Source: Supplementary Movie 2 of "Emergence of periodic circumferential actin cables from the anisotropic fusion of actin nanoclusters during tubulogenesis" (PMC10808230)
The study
The authors film actin beneath the apical (lumen-facing) membrane of tracheal cells in living Drosophila embryos while the tube widens, and combine this with RNAi, mutants and computer simulation to ask how the actin pattern arises.

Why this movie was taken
It is a fast, close-up recording in an otherwise unmanipulated stage 15 embryo, at the time point called -40 min (40 min before a reference time that the authors set from the actin pattern). Tracheal cells express lifeact::GFP (btl>lifeact::GFP), which labels F-actin; brighter means more signal. Left: Airyscan fluorescence, by the methods a maximum projection of three z-sections 0.3 µm apart. Right: the same square region (2.16 µm per side) binarized, with white for detected actin. Frames are 0.32 s apart; the printed clock runs from 0 to 31 s. Scale bar 0.5 µm. In the paper's analyses x is the tube's long axis and y its circumference; the movie is presumably oriented the same way, but this is not stated.

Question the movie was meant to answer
How do the actin structures in the apical cortex behave from second to second at this time point, in shape, position and contact with each other, and does their movement have any preferred direction?

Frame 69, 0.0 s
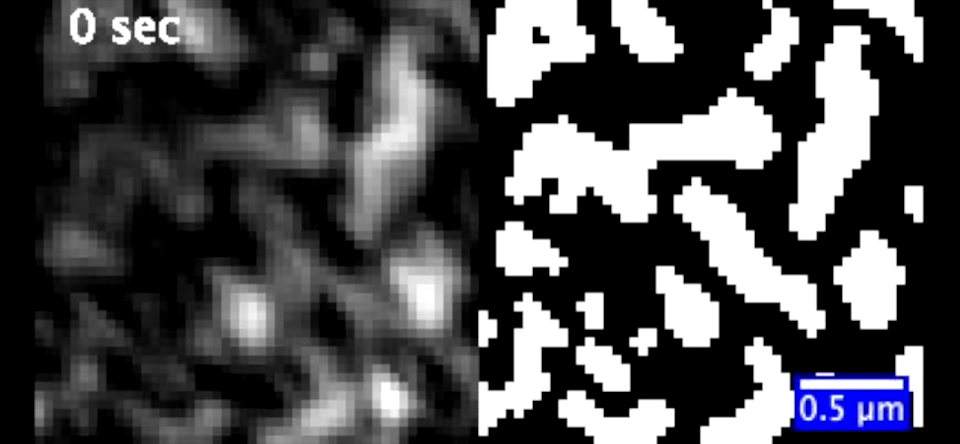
The apical cortex of a tracheal cell is a thin actin layer beneath the membrane facing the tube lumen. There, filament assembly, disassembly, crosslinking and myosin pulling can continually rearrange actin while the tube widens. From other work, tracheal cortical actin later forms regularly spaced bundles around the circumference, in register with ridges of the chitinous lining and dependent on the formin DAAM. This recording probes the stage before such order, asking whether the smaller structures move, merge and separate, and whether they favour the tube's long axis or its circumference.

At this moment F-actin is concentrated in discrete patches and short rods rather than in continuous parallel cables. The longest isolated rods reach about 1 µm, one nearly along the presumed circumference and another oblique, while a broader, branched assembly runs roughly crosswise to the first, so no single orientation dominates this small area. Lifeact signal is uneven: a few compact foci and one rod are much brighter than their neighbours, probably holding more filaments, though the binarized view gives bright and faint actin equal weight. Widths of about 0.2–0.3 µm approach the optical limit, so each structure is probably many filaments, and faint links may bridge apparent gaps. One frame cannot reveal movement.

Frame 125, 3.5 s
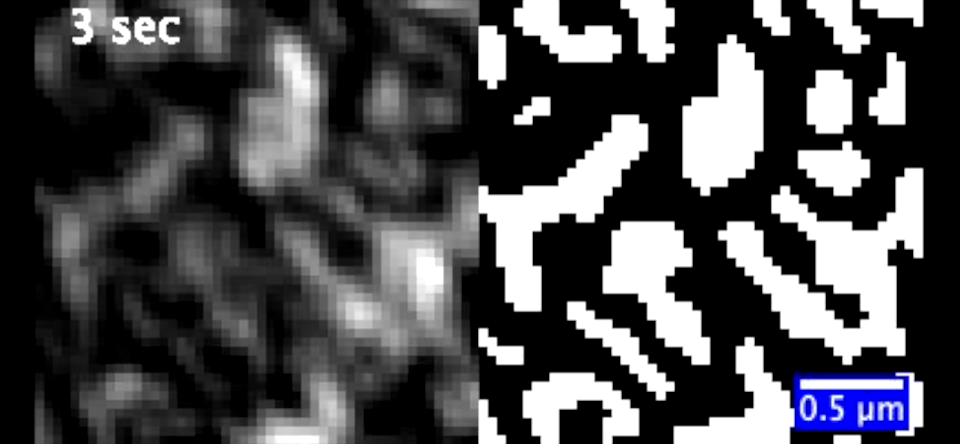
The cortex holds actin at a few fixed places while the finer rods and patches differ at every recording step. Averaged over 2–3 s, actin stays concentrated in an upper-centre focus, in a rod beside it along the presumed circumference, in a compact bright place below that rod, and in a large assembly at the field's edge that brightens from about 1.3 s. In single steps these places look focal, rod-like or branched, and smaller structures come and go: the compact focus near the middle is already gone by 0.3 s.

The fine changes carry no memory. Actin outlines 0.32 s apart are no more alike than outlines about 1 s apart, whereas assemblies that slide, swivel or grow over a second should look most alike at the shorter interval. The flicker is therefore either filament motion completed within a step or photon noise that sharpening and thresholding turn into rod shapes; the movie cannot tell which. Several oblique rods are roughly parallel at 3.5 s, another slants oppositely, and no sustained drift is evident.

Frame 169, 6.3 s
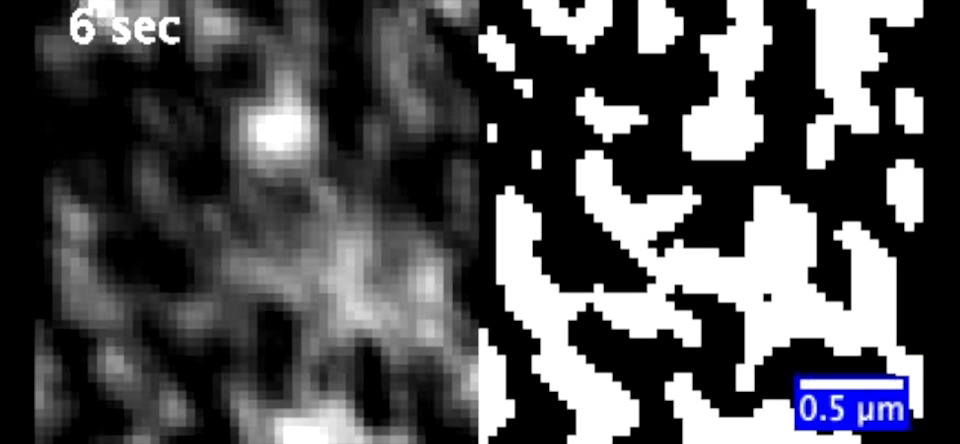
The cortex slowly shifts actin between fixed places, beneath a flicker that is renewed at every step. Compared with the first 3.5 s, the rod beside the upper-centre focus has lost about a third of its lifeact signal, while a second place about 0.2–0.3 µm from the bright lower place has gained about as much, and the large assembly at the field's edge has become the brightest actin in view. The upper-centre focus and the bright lower place stay where they were. Local assembly and disassembly, or filaments moving sideways, could each produce changes this slow.

The quicker shapes, such as the V-shaped mass at 4.4 s, the parallel rods at 5.4 s and the branched mesh at 6.3 s, each last about one step and may be fast filament motion or noise. Growth cannot be excluded on speed: in other work DAAM1 elongates filaments at up to about 570 subunits per second in vitro and mDia1 at about 1,450 [PMC6867828], roughly 1.5 and 4 µm per second, enough for half a micrometre in half a second. No common drift is visible along either axis.

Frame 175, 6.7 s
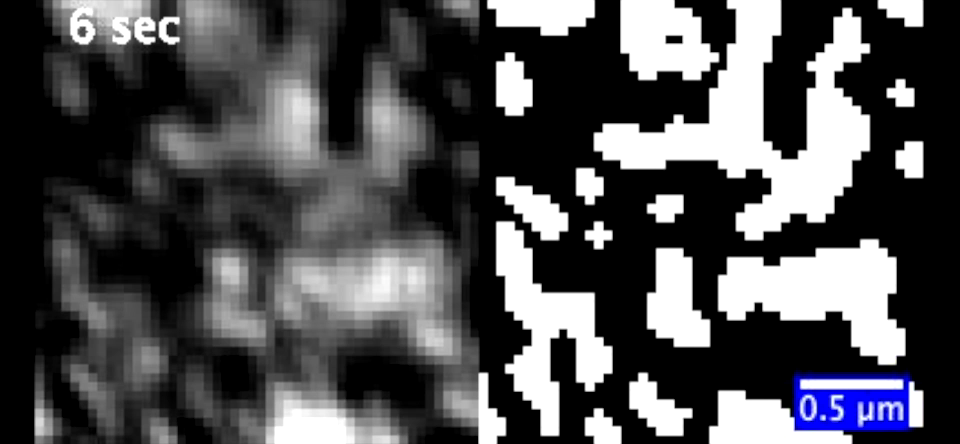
The cortex keeps actin at its established places through this single step, while the shapes at those places are redrawn. The upper-centre focus dims by about a fifth and looks elongated along the presumed circumference; beside it a curved rod brightens and touches it at the base. Below, the branched mesh of 6.3 s looks like a bar about 0.9 µm long, lying roughly along the presumed tube axis, with a short separate rod.

Changes this large occur at almost every step, and the focus often varies by as much, so one step cannot show that assemblies joined, separated or contracted. Threshold-thin contacts are especially uncertain, because a small change in faint signal makes or breaks them on the map. What holds is the location of the actin-rich places: filaments are retained or replaced there, even though the rods drawn at them point at right angles to each other and favour neither axis.

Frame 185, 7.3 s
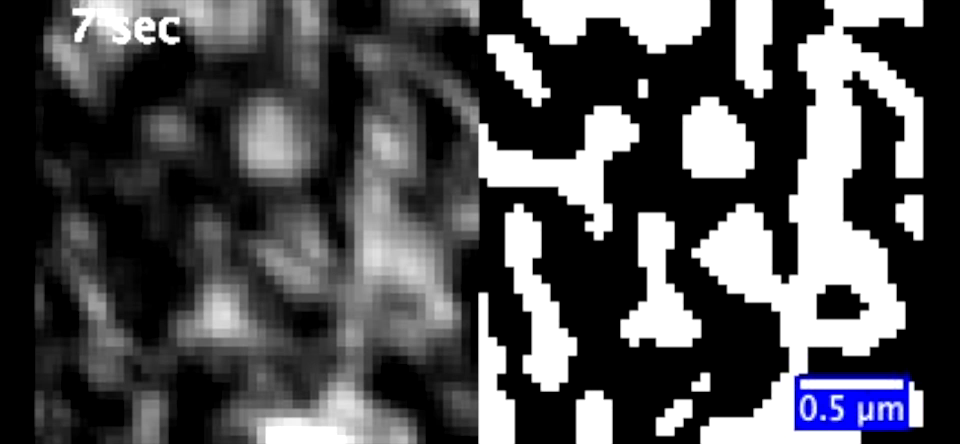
Actin remains at the same places over these two steps, and the lengthwise bar does not last, as expected if single-step shapes are not stable bundles. By 7.0 s the lower actin looks like a compact mass touching the curved rod, and at 7.3 s like a chain about 1.5 µm long near the presumed circumference, with uneven lifeact signal along it. The upper-centre actin is an oblique focus, then a rounder, dimmer one, without leaving its place.

A curved rod about 0.9 µm long appears at 7.0 s and is a small focus with a thin tail one step later. It lies across a weaker place that also holds actin at 6.0, 6.7 and 7.3 s, so the place has some duration although the rod shape does not. Assembly in one step would need nearly 3 µm per second, faster than DAAM1 but within the range reported for mDia1 in other cells [PMC6867828]; sideways motion, passage through the imaged layer or noise would also do. One brief circumferential chain does not establish a preferred direction.

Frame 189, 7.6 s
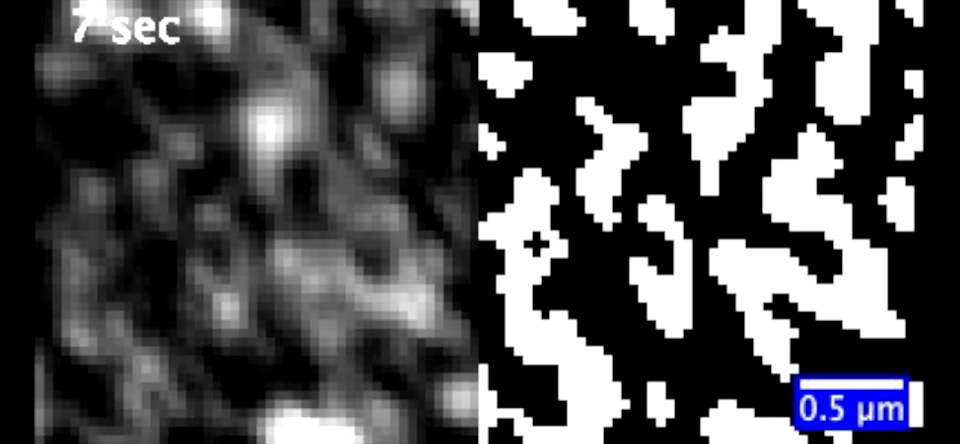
The cortex does not keep the circumferential chain beyond one step, so the chain was not a durable bundle. Its upper stretch is now a separate rounded patch, and the lower actin forms an oblique bar about 1 µm long, brightest at its far end. The upper-centre focus stays in place and is bright again with a thin tail, while a dim assembly along the circumference shows across the cell surface.

This does not reveal how the chain came apart. It may have been several assemblies in brief contact, or patches that a chance fluctuation in faint signal joined on the map for one step; the preceding steps show the same lack of memory. Brightening of the focus likewise stays within its usual variation. The opposite changes in different parts of the field have no common direction, but independent fluctuations would also give that result, so they say little about how filaments move.

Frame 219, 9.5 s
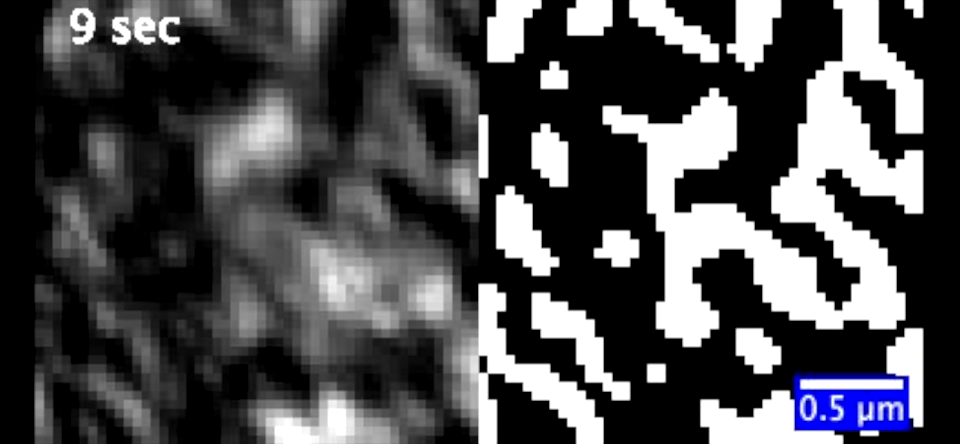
The cortex loses actin at some of its early places while keeping others. The bright lower place now averages about two thirds of its early lifeact signal, and the rod that lay beside the upper-centre focus is well below its starting level. The upper-centre actin persists in place, patch-like at 8.2 s, a dim branched mesh at 8.9 s and an oblique bar at 9.5 s, without a trend beyond its step-to-step variation. The large assembly at the field's edge stays bright.

The dimming of both sites at 8.9 s coincides with a drop of about a fifth in signal across the whole field, so it probably reflects the layer being imaged or the recording, not loosening at the sites. Between the sites, a strand 0.7–0.9 µm long along the presumed circumference is present in three successive steps, 7.9–8.5 s, over a weak place seen since about 6 s. Its repeated detection makes it more credible than the contacts at its ends, which change at every step. Nothing drifts steadily along either axis.

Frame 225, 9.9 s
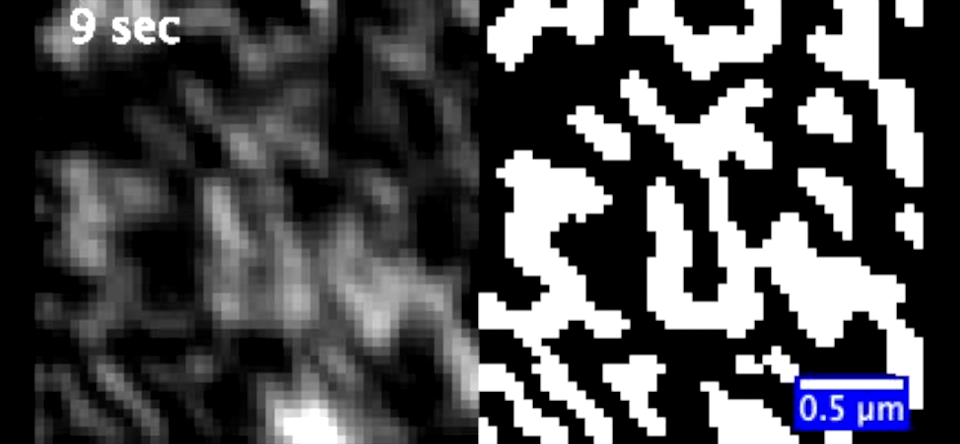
The cortex shows its least agreement between adjacent steps so far, and nearly every fine outline is different. The upper-centre bar is replaced by a dim, X-shaped mesh at about half its average signal, two rods about 0.6 µm long lie side by side along the presumed circumference where a faint strand had bridged the sites, and the lower actin looks like a wedge with a curved arm. The large assembly at the field's edge remains bright, so the image as a whole has not simply dimmed.

So complete a change in 0.32 s is more than gradual rearrangement of stable bundles would give. It could be filaments moving faster than the recording, but it is equally what noise would produce in dim actin once thresholded. Gains in one place beside losses in another do not separate the two. The paired rods appear in one step only, so they are no sign of a preferred direction, and the contacts at their bases are too faint to count as crosslinks.

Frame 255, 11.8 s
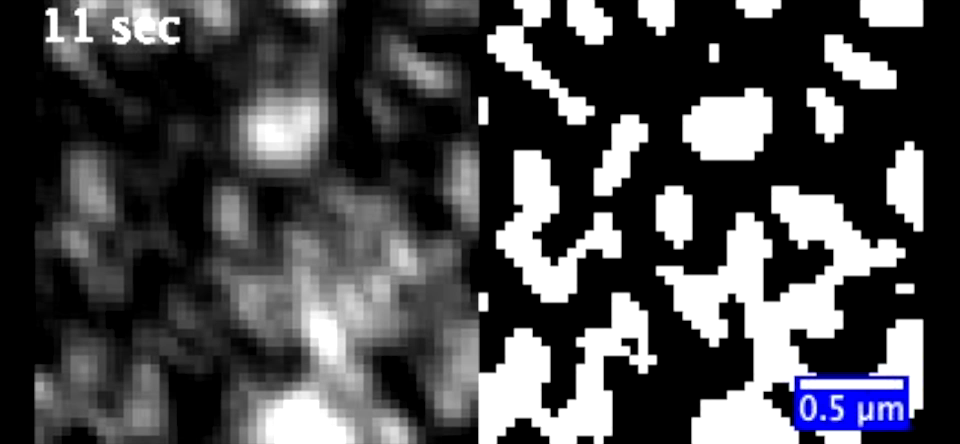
The cortex has transferred the lower actin from one place to another. The original bright lower place now has about half its early lifeact signal, while the place about 0.3 µm from it along the presumed tube axis is the brightest of the region, and actin farther in the same direction is also rising. Both places coexisted from about 3 s, so one faded as its neighbour filled, and no single structure visibly travelled. Disassembly at one and assembly at the other, or filaments passing between them, would fit. The rod that began beside the upper-centre focus has almost disappeared, and a weak elongated place toward the opposite side is beginning to brighten.

The upper-centre actin stays in place; its swings between small, oblique and round shapes are within its usual variation. Some of its dim steps coincide with a bright lower site, but a few such coincidences do not show an exchange or local contraction. An assembly over 1 µm long toward one side, near the circumference, appears in successive steps from 10.2 to 10.8 s and then breaks up on the map. Apart from the transfer, no common drift is evident.

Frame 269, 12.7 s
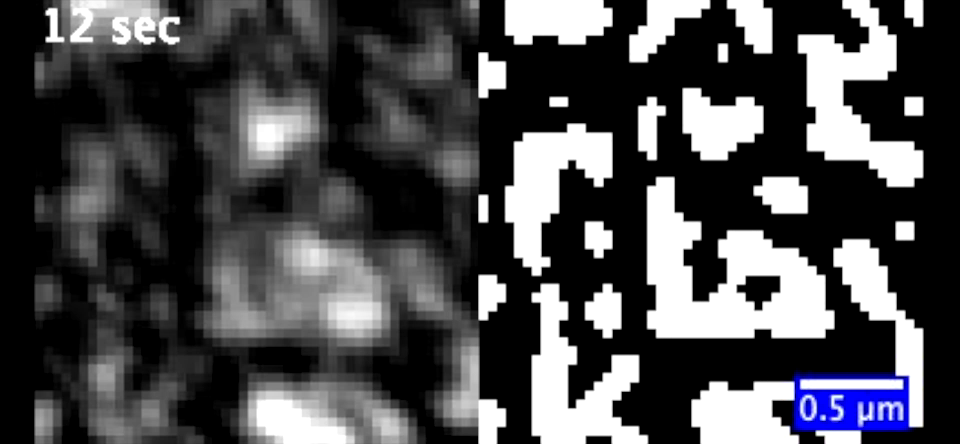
The cortex keeps its main actin-rich places through these three steps: the upper-centre focus, the lower region and the assembly at the field's edge, which is now the brightest actin in view. Their step-to-step agreement is somewhat higher than before because a larger share of the signal sits in these lasting places.

Over them the map draws long contacts that each last one step. At 12.1 s an oblique strand about 2 µm long, mostly faint in lifeact, touches the upper focus; at 12.3 s it is fragments, while a dim chain of similar length runs near the presumed circumference, and at 12.7 s that too is split. Single bundles would not be expected to be built and dismantled like this, but neither are assemblies meeting end to end demonstrated: faint patches crossing the threshold together would look the same. The lower site looks compact, then like an oblique band, then like a loop, without moving. Neither axis prevails.

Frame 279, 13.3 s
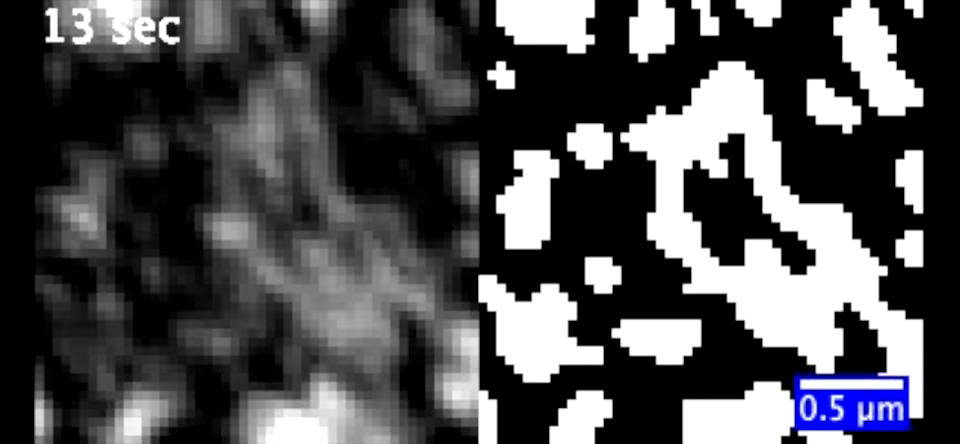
The cortex shows weaker foci and more faint strands for two steps, but this is not clear evidence that actin spread out. The upper-centre focus is about a third dimmer than in the preceding second, and at 13.3 s both it and the lower site look fibrous, joined on the map by two strands around an elongated gap. The network spans nearly 2 µm, yet its strands are faint, and the binarized view draws them as boldly as bright actin.

Lower peaks with wider apparent contact could mean filaments splaying from the foci. They could equally mean that bright actin was poorly recorded in that step, since a local threshold follows the signal down and then picks out faint texture. The assembly at the field's edge stays bright, so the whole field has not gone out of focus, although local tilt remains possible. The sites themselves have not moved. The strands run obliquely, as much of the fine flicker does, and show no drift along either axis.

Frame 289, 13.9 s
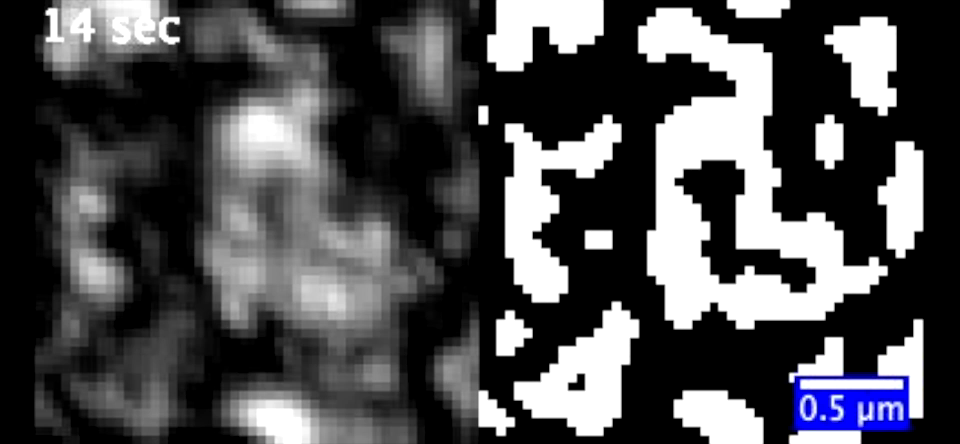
The cortex still holds its actin at the same two places, and the upper-centre focus is bright again in both steps, above its average level. That quick return argues that the pale, fibrous appearance at 13.3 s was not a lasting dispersal of filaments. At 13.6 s the upper actin is a compact focus and the lower an oblique one; at 13.9 s the upper is broader, and dim strands on the map enclose a gap about 0.6 µm long between the sites.

A strand on one flank joins the sites at 13.3, 13.6 and 13.9 s, so weak actin probably does lie between them, though its outline and brightness differ each time. The rest of the contact is too brief and faint to interpret, and nothing here reports myosin or crosslinkers drawing filaments together. Toward one side, the elongated actin along the presumed circumference is present in both steps, as two foci by 13.9 s, while smaller neighbouring pieces change. Nothing drifts along either axis.

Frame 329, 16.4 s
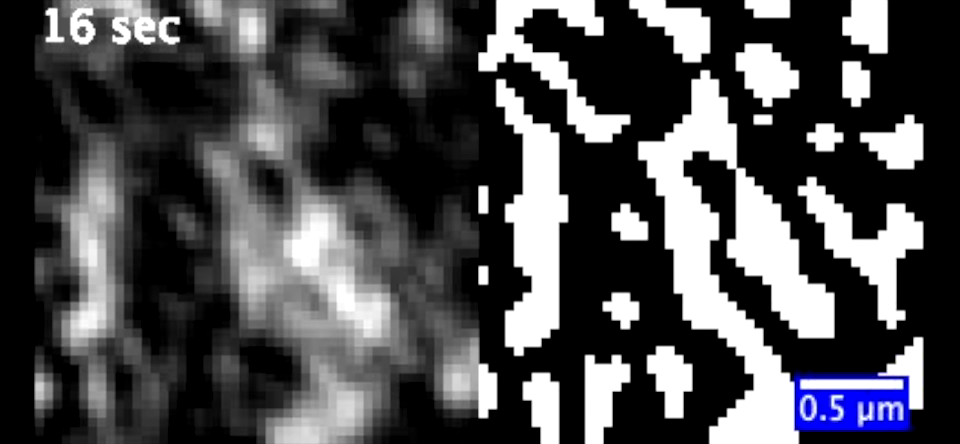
The cortex builds up a rod along the presumed circumference, the clearest lasting change of this interval. Toward one side, a weak elongated place that brightened from about 8 s now carries two to three times its early lifeact signal. Averaged over 2–3 s it is about 0.6–0.7 µm long and 0.25 µm wide, and it is recognisable in nearly every step from 14.4 to 16.4 s. Its gaps and changes of length within that time are no larger than the fine flicker elsewhere, so it is probably one persistent structure, perhaps crosslinked or repeatedly refilled; the movie shows neither.

The upper-centre focus keeps its place and average signal. Contact with the lower site is absent in most steps but returns on the map at 14.9–15.1 s as well as at 16.4 s, when a faint strand over 1.5 µm long runs beside a brighter bar about 0.9 µm long. The edge assembly, brightest earlier, has begun to fade. The new rod does not travel along either axis, and the parallel strands near the lower site are oblique.

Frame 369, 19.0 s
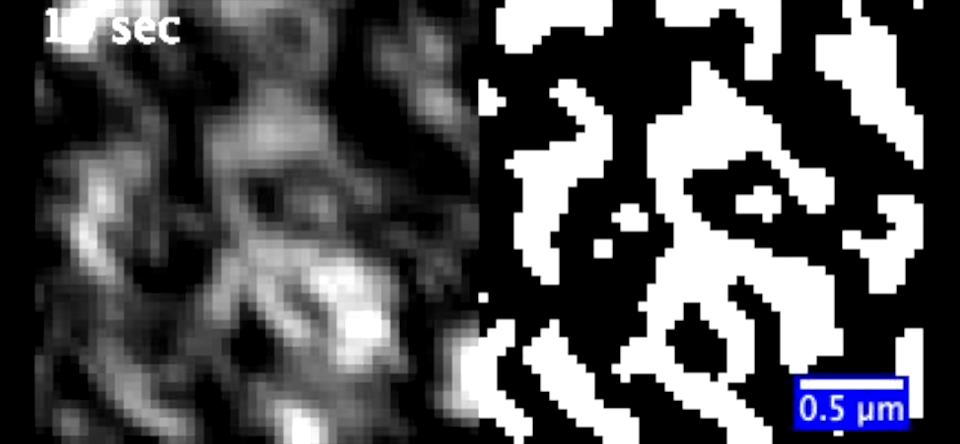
The cortex now shows its lower actin as two neighbouring gathering places about 0.5 µm apart. Averaged over a few seconds, one lies toward the centre and has been gaining lifeact signal since about 10 s, while the other holds steady. At 18.2 s single steps resolve them as a bright focus and a second focus or bar. Actin could be assembling at the inner place or collecting there; the gain is too gradual to be the fast flicker.

The upper-centre focus keeps its position and average brightness. It looks like a dim mesh at 17.1–17.3 s and a bright focus one step later, and some of its bright steps coincide with a dim lower site, but such alternation is not consistent and does not show exchange between them. The circumferential rod stays in place at nearly its earlier strength, varying in outline. Oblique strands recur on one diagonal, but the step-to-step flicker leans that way in every part of the field, so this may be the grain of the recording and not an alignment of filaments. There is no steady drift.

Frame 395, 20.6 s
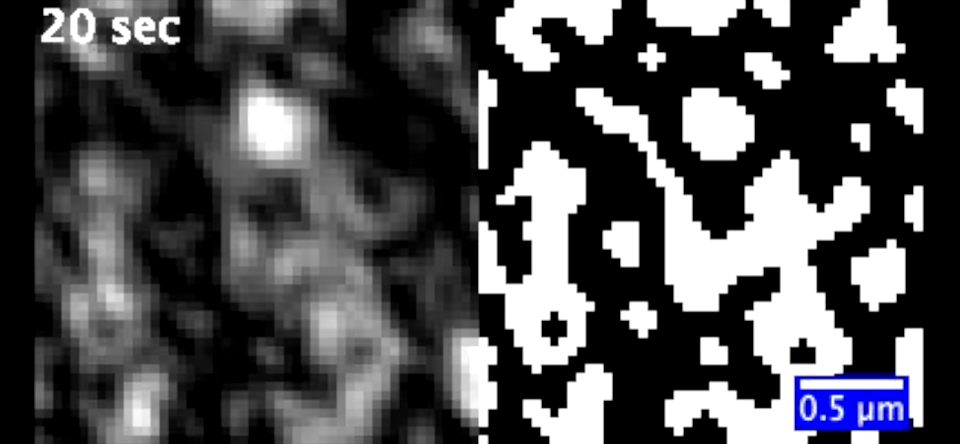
The cortex changes little over this second and a half beyond its usual flicker: the upper-centre focus, the two lower places and the circumferential rod all keep their positions and, within their variation, their average lifeact signal. The upper actin brightens over the last four steps to an isolated focus about 0.4 µm across at 20.6 s, while the lower actin looks like an oblique band and then a dim branched mesh.

This is compatible with filaments being compacted at one site as they splay at the other, but it is one coincidence: across the steps so far the sites do not brighten and dim in opposition. A run of four rising values is also within what independent fluctuations give. The circumferential rod is broken into oblique pieces on the map at 19.8 s and whole again in the next step. Reassembly of a bundle that fast, in the same place and orientation, is less likely than a rod that persisted and was poorly detected once. Neither axis shows drift.

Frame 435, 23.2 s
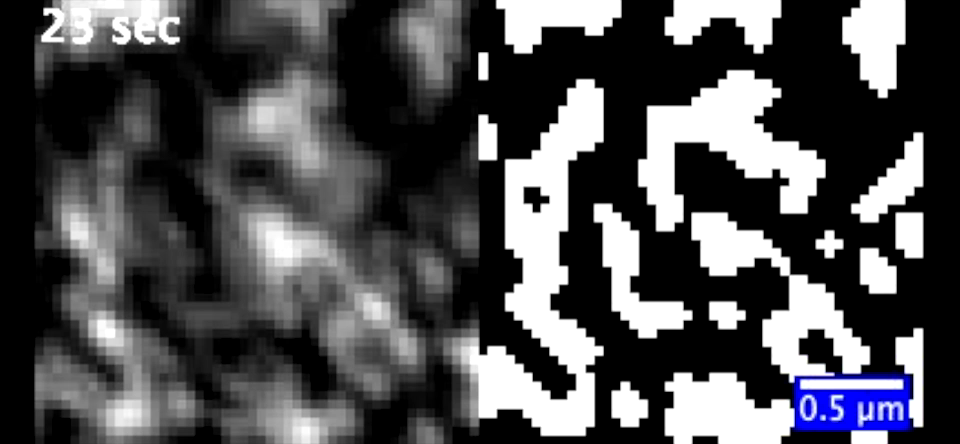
The cortex stays in a steady arrangement for over two seconds. The upper-centre focus is at its brightest on average, both lower places keep about the same lifeact signal, and the circumferential rod persists with the same length, width and orientation. Actin is therefore held or continually replaced at these places for many seconds, far longer than any outline drawn at them. The pale lower mesh of 20.6 s is bright again within a step, which fits a detection lapse at least as well as refilling.

Contact between the upper and lower sites appears at 21.9 s, is absent at 22.1–22.3 s, and returns at 22.5–22.8 s as a bright curved strand. Averaged over a few seconds, the gap between the sites is less dark than at the start, so some actin does seem to have accumulated there, although single contacts cannot be timed. Toward one side the rod joins other pieces in a chain about 1.7 µm long by 23.2 s; its brightest pieces lie obliquely and the join may be chance. Nothing drifts steadily along either axis.

